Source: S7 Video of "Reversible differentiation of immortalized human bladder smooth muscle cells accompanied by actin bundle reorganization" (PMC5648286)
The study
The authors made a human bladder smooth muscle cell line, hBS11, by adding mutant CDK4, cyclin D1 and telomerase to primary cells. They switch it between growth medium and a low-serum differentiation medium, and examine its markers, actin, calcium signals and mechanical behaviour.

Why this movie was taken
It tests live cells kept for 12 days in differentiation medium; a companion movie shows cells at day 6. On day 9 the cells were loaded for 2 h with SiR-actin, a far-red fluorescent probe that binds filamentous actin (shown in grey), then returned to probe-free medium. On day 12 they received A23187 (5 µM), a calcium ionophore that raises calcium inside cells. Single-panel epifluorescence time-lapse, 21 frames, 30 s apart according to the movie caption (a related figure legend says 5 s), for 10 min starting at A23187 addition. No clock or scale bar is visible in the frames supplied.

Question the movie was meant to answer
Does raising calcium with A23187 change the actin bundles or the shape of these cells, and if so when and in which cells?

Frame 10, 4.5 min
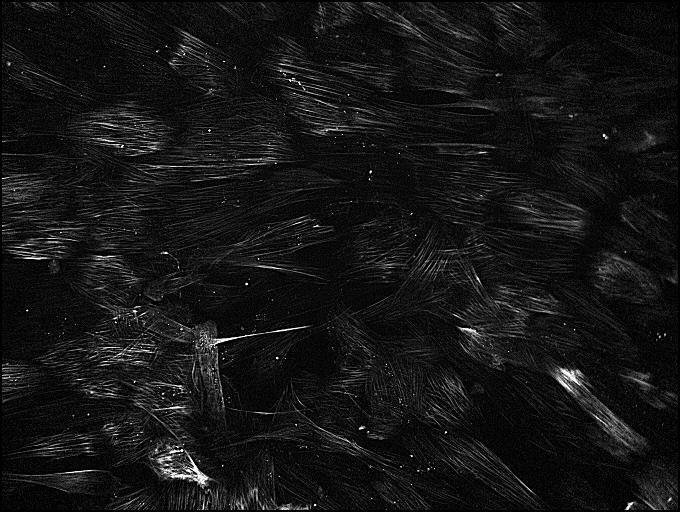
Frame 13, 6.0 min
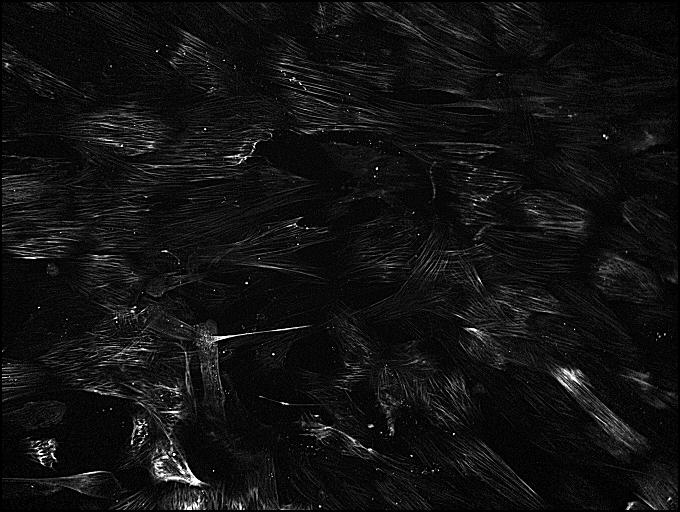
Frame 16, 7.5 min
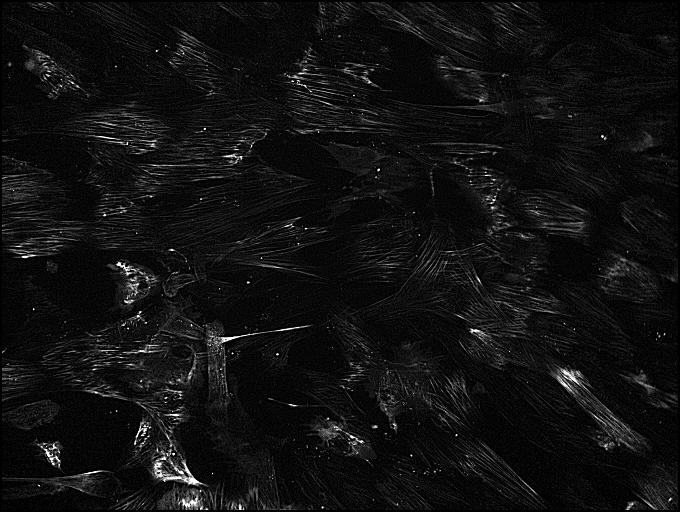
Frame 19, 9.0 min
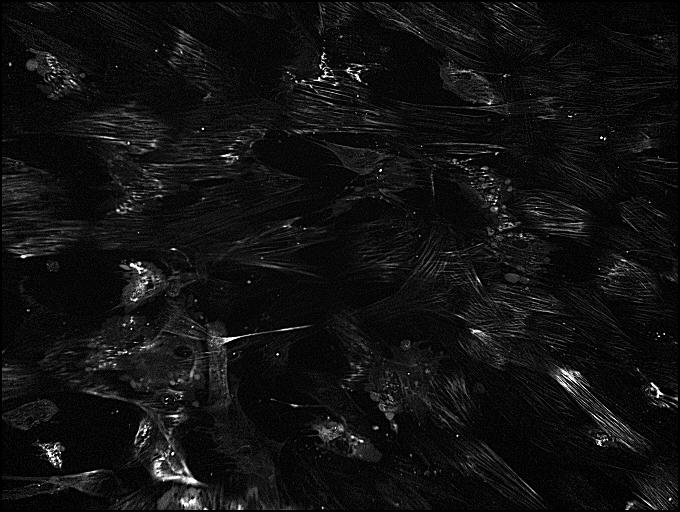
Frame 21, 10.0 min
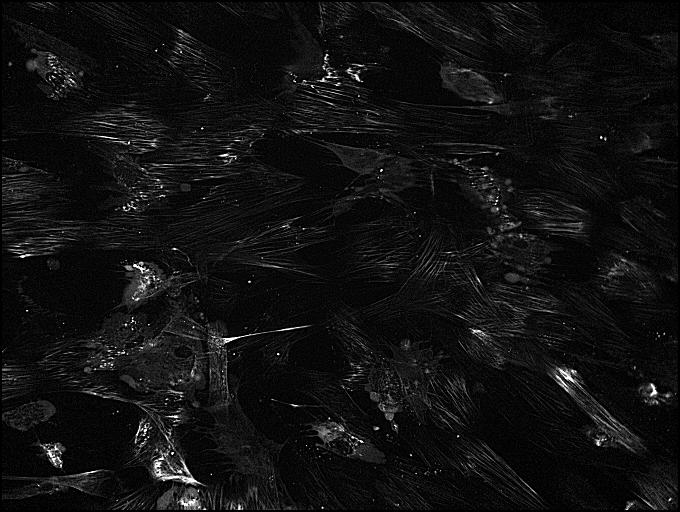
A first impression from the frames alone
One half of a cell loses its parallel bundles after its edge parts, while its other half keeps them. Frames: aligned fibres are clear through 6.0 min, are replaced by diffuse mottled signal by about 7.0-7.5 min next to the newly freed margin, and stay lost, while the outer half and concave lower margin keep many aligned fibres. Established: high calcium can activate severing proteins, and bundles can disassemble when tension falls. Inference: the order (parting first, loss afterwards, on the unloaded side) favours tension-dependent disassembly, with calcium uniform in the cell; local calcium or severing remains possible. It could also be two overlapping cells, since borders are not labelled.

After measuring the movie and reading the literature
Contracting actin cables withdraw from one cell side
After calcium was raised, the actin cables beside a newly opened gap in one patch of muscle cells were lost, partly because cable ends slid 12-26 micrometres or so away from the gap, which looks like the cable contraction the authors already describe.

Calcium, tension, adhesion and membrane were not imaged, so the cause of bundle loss here cannot be tested; what follows separates what is seen from what is inferred. It concerns one site.

Seen: a sheet of differentiated bladder muscle cells receives an ionophore. Beside a vertical actin strap, edge and strap are dragged left together, part between 5.5 and 6.0 min, and then relax to the right. The strap side later loses its parallel bundles and becomes a grey, nucleated, blebbing sheet. So the clearing is real.

The claimed contrast between halves is only partly right. The first fall in fibre alignment, at 6.0 min, is as large in the outer half (0.56-0.64 of baseline) as near the strap (0.54-0.57), and by 10 min most of the outer half is low as well. The difference appears from about 7 min, when bundle ends move away from the strap. Template tracking follows this for 26 px in one row band; in a second band it is 12 px with one backward step.

Disassembly because tension fell on the freed side is therefore not supported. The early fall is not confined to that side, its order relative to parting is within one frame, a free end elsewhere kept its bundles (1 of 1 measured), and the arc along the freed edge survives. The lower margin may be another cell: a dark gap opens beside it, and the authors show that these cells can lie on top of one another (S2 Fig).

Contraction is the best account, at about 65%. In 12 other areas chosen because they changed, 9 show bundles shortening into knobs or clumps and 3 turn mainly grey or blebbing (by eye). Day-6 cells change in under 2% of fibre pixels, against 39-42% here. Against it, the outer half gains no fibre signal (0.73 of baseline), so compaction there is not shown, and the total loss (0.71) is within the range of random bands in a field that itself falls to 0.81. Some severing or blebbing may contribute.

The source paper already reports bundle contraction within 10 minutes; Fig 6A shows bundle ends drawn back from a cleared area, and Fig 6B the knobs. It gives no timing within a cell and, in the passages read, no blebs. Actin loss on tension release is known in this cell type (PMC2917357). Little is left that is new.

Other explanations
1) Disassembly in place because tension fell on the freed side (first reader): about 10% as main cause. For: diffuse signal rises near the strap; band fibre signal falls to 0.71. Against: the first fall is equal in both halves; the remaining ends move; 1 of 1 measured central-left free end keeps or brightens its bundles (1.36-1.43); the arc at the freed edge persists to f21.
2) Calcium-activated severing or calcium overload with blebbing: about 15% as main cause, and a likely contributor. For: the early two-sided fall; 3 of 12 areas become mainly grey or blebbing. Against: moving ends, knobs in 9 of 12. Untested: no calcium or severing read-out.
3) The two 'halves' are two or more cells: about 50%, compatible with the best account. For: a dark gap (10-15 grey levels; bare background 7) opens between sheet and lower margin; crossed fibres at f1; S2 Fig shows hBS11 cells lying on top of others. Against: the gap is not fully at background; no membrane label.
4) Focus, bleaching or display: about 5% as main cause. The field as a whole dims to 0.81 and a quiet region to 0.87, which contributes to the early fall, but the end movement is directional and day 6 is stable (0.98).

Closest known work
Nearest: PMC5648286 (source; opened at passages, Fig 6 viewed): same movie; contraction of bundles into knobs. Left as new: only the timing at one site, which is descriptive.
PMC2917357 (opened at passages): human bladder smooth muscle cells lose about 50% of F-actin after a transient 10% stretch, attributed to release of tension and recovering within 5 min. Same cell type and the first reader's mechanism; no ionophore or half-cell pattern.
PMC4714978 (opened at passages): ADF/cofilin disassembles non-contractile stress fibres, contractile ones are protected (U2OS). Same principle as rival 1; different cell and trigger.
PMC4559901 (opened at passages): laser-cut stress fibres retract to a plateau with a time constant over 80 s. Similar decelerating shape; no ionophore. I did not fit a time constant.
PMC5140269 (opened at passages): ionomycin-driven actin reset; stress fibres much less affected. Differs in target and reversibility.

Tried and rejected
A two-step, one-sided failure (my first version of the novel case): narrowed, because the f13 fall is equal in both halves. A 30 um recoil in both bands: narrowed, templates give 26 px and 12 px. Compaction into the outer half: not shown, its fibre signal ends at 0.73. An exceptional 25% actin loss: rejected, random bands reach this. Lasting alignment in the outer half: rejected. Parting clearly before loss: unresolved at 30 s; at x 140-160 energy was 0.73-0.78 before parting in one measure and 0.87-0.92 in another. A free edge being sufficient for loss: rejected by 1 cell. Local contrast in small strips was too noisy for a per-strip time. Optical flow did not follow the ends.

